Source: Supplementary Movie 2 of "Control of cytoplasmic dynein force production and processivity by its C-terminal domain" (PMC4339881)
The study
The authors make recombinant rat cytoplasmic dynein motor domains in insect cells, joined into dimers by an N-terminal GST tag, and ask what the C-terminal part of the motor domain does. They compare a full motor domain (MD-WT) with a version lacking the C-terminal cap (MD-ΔCT), using optical trapping, ATPase and microtubule gliding assays.

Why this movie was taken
It is the gliding assay for MD-ΔCT, done in the same way as a companion movie with MD-WT. There are no cells. Many motors are attached to a glass coverslip through anti-GST antibodies, and fluorescent (TMR/TRITC-labelled) taxol-stabilised microtubules are added in solution with ATP (3 mM is stated for the companion movie). The motors are not labelled; the bright filaments are microtubules. Single panel, greyscale, TIRF microscopy with 1 s exposures; playback is 7 times real time. The exact frame interval and total duration are not stated, and no clock is printed. Scale bar 5 µm.

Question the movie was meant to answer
How do microtubules behave over time on a surface coated with dynein motor domains lacking the C-terminal cap?

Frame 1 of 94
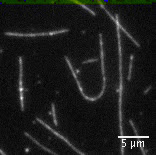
Surface-bound dynein motor domains hold microtubules against the glass, where ATP-driven stepping should move them. Each motor has an AAA+ ring that hydrolyses ATP, a linker that swings to produce the power stroke, and a stalk ending in the microtubule-binding domain. In MD-ΔCT the C-terminal cap, which packs against one face of the ring, is missing. From other work, dynein walks toward the minus end, so anchored motors should push each filament with its plus end leading. Yeast dynein naturally has a much shorter C-terminal region, so the deletion asks whether the mammalian cap tunes speed, force or attachment.

The motors are unlabelled, and taxol should keep filament length steady, so a filament advancing along its own axis will report their collective work. Here, microtubules from about 1.5 to over 20 µm lie in focus along their visible lengths in the thin TIRF layer, consistent with attachment at many points. One is bent into a hairpin only about 3–4 µm across. Microtubules are too stiff for thermal motion alone to do this readily, so motors probably pushed it against a pinned or slower segment, although it could have landed bent. Bright spots on some lattices may serve as tracking marks. A single frame shows neither movement nor polarity.

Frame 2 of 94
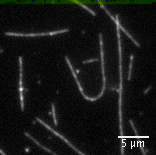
The dynein motors hold the microtubules stationary over this interval, with no gliding yet. The hairpin keeps its bend and the positions of both its ends, and the bright lattice marks on several filaments stay in place, so any sliding is below roughly 0.1 µm. In the companion movie, full-length MD-WT motors carry filaments about 0.4–0.5 µm between successive frames. If the frames here are spaced alike, that motion would already show. Slow stepping, or motors bound without productive stepping, are therefore more likely than too little time, although one interval is thin evidence. The unchanged hairpin leaves open whether motors bent it or it landed that way.

The one distinct change is a faint, diffuse streak about 1.5 µm long, now extending from beside the spot next to the longest microtubule toward the hairpin. This is probably a loosely held stretch of microtubule that has dipped into the TIRF layer, blurred by its own thermal motion during the 1 s exposure. It could be a short fragment or the hanging end of a longer filament whose remainder lies above the excited layer, and the spot need not be part of it. None of these readings requires motor stepping.

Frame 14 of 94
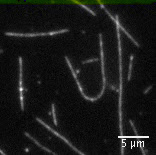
The dynein motors still hold the microtubules without resolvable gliding. Filament ends and lattice marks average less than 0.1 µm from where they started. If each movie frame is a separate 1 s exposure, this spans 13 s, so any steady speed is below roughly 8 nm/s. The companion movie supports that timing: at 1 s per frame its MD-WT filaments cover 0.4–0.5 µm each frame, matching the 460 nm/s stated for it. Such motors would have carried these filaments about 6 µm by now, so very slow stepping, or binding without productive stepping, is favoured over too little time.

The hairpin also keeps its curve, so surface attachments are resisting the lattice's tendency to spring straight; these could be long-lived motor bonds or nonspecific sticking. The faint piece beside the longest microtubule stays blurred but keeps nearly one place, its brightest part about 0.9 µm from the spot. It is neither settling flat nor travelling, which fits a loosely held stretch moving thermally about a restraint, and shows how firmly the other filaments are held. MD-WT glides in the matching assay, so the stall goes with this construct and its surface, but that alone does not say whether motors without the cap grip, idle or are inactive.

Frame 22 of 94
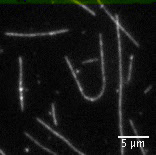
The dynein motors still hold every well-attached microtubule without resolvable gliding. Filament ends, lattice marks and the hairpin stay put to within about 0.1 µm over 21 s since the start, if each frame is a separate 1 s exposure, so any steady speed is below roughly 5 nm/s. Very slow stepping remains possible, as do motors bound without productive stepping.

The loose piece beside the longest microtubule shows what a weakly attached filament does instead. Within a few frames it fades, reappears about 0.9 µm closer to the hairpin, fades again, and passes as a faint haze against the longest microtubule. By the end it has gone from its old place, and a faint patch has appeared on the far side of the longest microtubule, just beyond the lower tip of the short filament there. The coincidence suggests one mobile end that has swung about 2.5–3 µm sideways, rather than a piece that bleached or a loosened tip of the short filament, whose own end has not clearly moved. Such quick wandering, without a preferred direction, fits thermal motion and not directed stepping.

The bright spot stays where it was throughout. It is therefore probably a separate stuck particle or fragment and not the pivot of the moving piece.

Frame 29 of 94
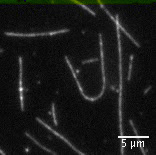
The dynein motors still hold the hairpin and its neighbours firmly, and no microtubule has begun to slide. The two filaments near the hairpin's bend, the diagonal one and the curved one all keep their visible ends within about 0.1 µm of where they started. The small wanderings that remain have no steady direction, as position noise would. With 28 s elapsed at 1 s per frame, this leaves room only for motion of a few nanometres per second, far below the MD-WT speed in the companion assay.

The loose piece has come back to its former place between the hairpin and the longest microtubule. It reappeared within one frame of its excursion to the far side and has since stayed there as a patchy, blurred streak. The far-side patch beyond the short microtubule vanished at the same moment, which supports one end swinging across and returning. Return to the same place suggests that this position is favoured, perhaps by a weak contact or by where the rest of the filament is held. That rules out bleaching or lasting detachment as the reason it faded, and a thermal swing explains it without any stepping.

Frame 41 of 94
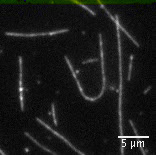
The dynein motors continue to hold the microtubules without resolvable sliding. The two filaments near the hairpin's bend and the diagonal one crossing the longest microtubule keep their visible ends within about 0.06 µm of their starting positions, and neither neighbour progresses along its own axis. The curved filament beyond the hairpin's open end likewise keeps both ends and its lattice mark. At 1 s per frame this is 40 s, so steady movement is at most about 1–2 nm/s, while MD-WT motors in the companion assay would have carried a filament some 18 µm.

Stable ends on filaments of very different length and orientation argue that holding is a property of the whole surface and not of one snagged filament. They fit motors that bind strongly and almost never step productively, or attachments that are not motors at all; the images do not separate these.

The hairpin keeps its bend. The loose piece between it and the longest microtubule has also settled into its usual place, about as bright as before and still blurred. It is the only lattice here with visible freedom, and it is neither binding down nor moving on.

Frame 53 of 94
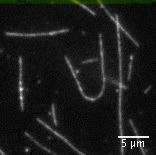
The dynein surface appears to have caught the loose piece in a new place, while the well-attached microtubules do not move. Both hairpin ends, its curve, the neighbouring filaments and their lattice marks hold position within less than 0.1 µm, giving no sign of transport.

The piece between the hairpin and the longest microtubule kept its place for most of this interval, then dimmed and shifted against the longest microtubule. In the next frame a streak crossed that microtubule and ended about 1 µm beyond it. Its visible end has jumped about 2.3 µm in a frame or two, to near where a faint patch appeared briefly around frame 22. It is now sharp at that end and fades back toward the hairpin over 3–4 µm, whereas the bright spot nearby has not moved, confirming that it is separate.

So abrupt a change beside motionless neighbours fits diffusion and capture better than motor-driven gliding: a fluctuating end probably let go of a weak restraint, swung across and bound. A new microtubule landing from solution is also possible, although the old streak disappeared just as this one arrived. Either way the surface can still capture lattice, whether through MD-ΔCT or nonspecific sticking.

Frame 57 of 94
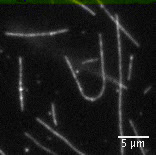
The surface is probably drawing down one long microtubule from solution rather than gliding it. The streak crossing the longest microtubule keeps its far end fixed to within about 0.05 µm. Its first 3–4 µm, up to the hairpin's closer arm, brighten into a narrow line. Beyond that a faint haze continues in line across the hairpin and, by the end, out to the curved microtubule about 20 µm away. The haze widens away from the fixed end, from under 1 µm near it to about 3 µm in its outer part. That is the pattern of a filament pinned at one end, with the rest pivoting and bending above the glass, where TIRF excitation is weak. A second microtubule drifting past could still explain the most distant haze, but would not need to line up with the pinned end.

In the last frame the whole haze narrows and brightens, so the free length is coming closer to the glass. As it does, more lattice can bind, and each new contact should limit the movement of the next stretch. MD-ΔCT motors could supply those contacts, although nonspecific sticking remains possible. The settled microtubules, including the hairpin, show no resolvable sliding, so capture proceeds here without obvious transport.

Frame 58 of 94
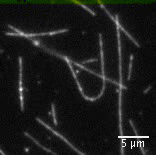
The surface has now captured almost the full length of the long microtubule in one step, supporting my single-filament reading over a second one drifting past. It runs from its fixed end beyond the longest microtubule, across both hairpin arms and over the curved microtubule, about 21 µm in all. More than 10 µm sharpened within one frame interval while the anchored end stayed put, so this is free lattice falling into the TIRF layer, not motor-driven gliding.

Capture did not run strictly outward from the anchored end. The far tip is already sharp, whereas 4–5 µm between the hairpin's open end and a bright, slightly blurred mark remains hazy, nearly twice as wide as the bound lattice. That stretch is probably still fluctuating just above the glass, between contacts on either side. MD-ΔCT motors could be making those contacts, though nonspecific sticking remains possible. The crossed microtubules and the hairpin do not shift, showing again that binding occurs without resolvable transport.

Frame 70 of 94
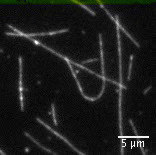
The surface has now bound the last loose stretch of the newly captured microtubule, and the filament has not started to glide. The hazy lattice between the hairpin's open end and the bright mark narrows gradually for three frames, drops sharply at the fourth, and is fully narrow within about eight. The mark also tightens and brightens by about half, confirming that this stretch had been fluctuating just above the glass between two contacts.

This filament is a useful test because it arrived during the movie. Motors working at the MD-WT speed of the companion assay would have carried it about 5 µm in these 12 s. Instead its anchored end, its far tip and its mark all stay within about 0.05 µm along the lattice. The only early shift is the mark moving about 0.1 µm sideways in one frame, as slack lattice would when it is pulled flat.

The neighbours near the hairpin's bend do not move either. Capture without transport fits tightly bound, nearly stalled motors, though nonspecific sticking is not excluded.

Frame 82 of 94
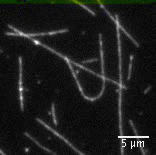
The dynein surface keeps hold of its microtubules without resolvable transport, and this now includes the newly captured one, which has stayed bound from its anchored end to its far tip. Its bright lattice mark and its crossings with both hairpin arms have not moved, so full contact with the surface did not start it gliding. A short microtubule between the hairpin arms also holds its place. With few possible contacts, it should have less opposing drag than the long filaments, yet it neither advances nor escapes.

The diagonal microtubule and the two neighbours near the hairpin's bend keep their visible ends within about 0.05 µm of where they began. Over about 81 s, if frames are 1 s apart, trackable filaments therefore average less than about 1 nm/s, hundreds of times slower than MD-WT in the companion assay. This fits many persistent, unproductive attachments. Motors in a tightly bound state could provide them, but nonspecific sticking and the missing cap's role cannot be separated here.

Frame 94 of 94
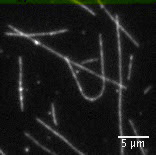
The dynein-coated surface ends the movie as it has been throughout, holding microtubules without resolvable transport. The hairpin, its neighbours and the short microtubule between its arms stay put. About 36 s after capture, if frames are 1 s apart, the newly bound filament has kept its bright mark and its anchored end in place. Its far tip looks up to about 0.1 µm shorter, but as the rest has not moved with it, this is dimming or wobble of the tip and not sliding.

Over roughly 93 s, trackable filaments moved no more than about 0.05 µm, or 0.5 nm/s on average. In the companion movies made to match, MD-WT carries filaments 0.4–0.5 µm per frame, and a yeast motor that naturally lacks the cap about 0.15 µm per frame. The assay can therefore show gliding, and lack of a cap does not by itself prevent it. Here the surface captures microtubules and holds them, but does not carry them. My guess is that this mammalian motor, cut short, releases the lattice too slowly or steps too rarely, so each bound motor brakes its neighbours. Inactive motors or nonspecific sticking would look similar here; ATPase rates and single-motor trapping are needed to separate these possibilities.

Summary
Dynein motor domains fixed to glass should use ATP-driven linker swings to push bound microtubules along. Here the MD-ΔCT-coated surface captured and held filaments without resolvably carrying them. Times assume one 1 s exposure per frame, which fits the companion MD-WT movie: its filaments cover 0.4–0.5 µm per frame, as the stated 460 nm/s predicts. From 0 to 93 s, trackable filaments here shifted no more than about 0.05 µm on average, below 1 nm/s, and a hairpin kept its bend.

The main event was an attachment. A blurred streak between the hairpin and the longest microtubule was probably the low-hanging end of a long filament fluctuating above the glass. It kept one place for most of the first 50 s, apart from an excursion at 16–22 s that seems to have swung it briefly across the longest microtubule. By 51 s an end had bound beyond that microtubule, a faint widening haze marked the free remainder, and by 57 s nearly all of its 21 µm lay in the TIRF layer. The last hazy stretch settled over four to eight more frames. The filament then stayed in place to the end, so fresh binding did not lead to transport either.

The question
On this surface, microtubules stay bound and essentially stationary, and a late-arriving one is captured and then held. Frames 1, 22, 53 and 94 show the lack of gliding; frames 53, 58 and 94 show capture without later transport. The behaviour is therefore answered clearly within the resolution and length of this movie; stepping slower than about 1 nm/s could be missed. The companion movies show that the assay can report gliding. MD-WT moves filaments hundreds of times faster, bending some into loops, and a yeast motor that naturally lacks the cap moves them about 0.15 µm per frame. The stall therefore goes with this shortened mammalian motor, while a missing cap alone need not stop gliding. The cause is answered only partly. Tight binding or rare stepping would fit, but inactive protein or nonspecific sticking would look the same. ATPase rates and trapping data are needed.

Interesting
First, the hairpin persists. With a bend radius near 1.65 µm, its attachments must resist a force of roughly stiffness divided by radius squared. Published stiffness values for paclitaxel-stabilised microtubules span two orders of magnitude (PMC8287809), so I estimate anywhere from about 0.1 to 12 pN. I am sure the shape is stable, but unsure that motors hold it or made it. Washing in high salt, or comparing motor-free antibody surfaces, would test this.

Second, the long filament binds at separated places, and the stretch between them settles later. Contacts probably limit fluctuation and promote further binding. I am fairly confident of this order, but not of what binds. Faster imaging across several motor densities would show whether settling speeds up with more motors.

Third, microtubules only 1–2.5 µm long, with few possible contacts, neither glide nor escape. This hints at long-lived bonds rather than just many motors braking one another, though sticking is possible. From other work, dynein grips microtubules more strongly under backward load (PMC6659695), so a few slow motors could brake others effectively. My confidence is low. Diluting the motors, changing ATP or ADP, and measuring single-motor dwell times would separate these explanations.

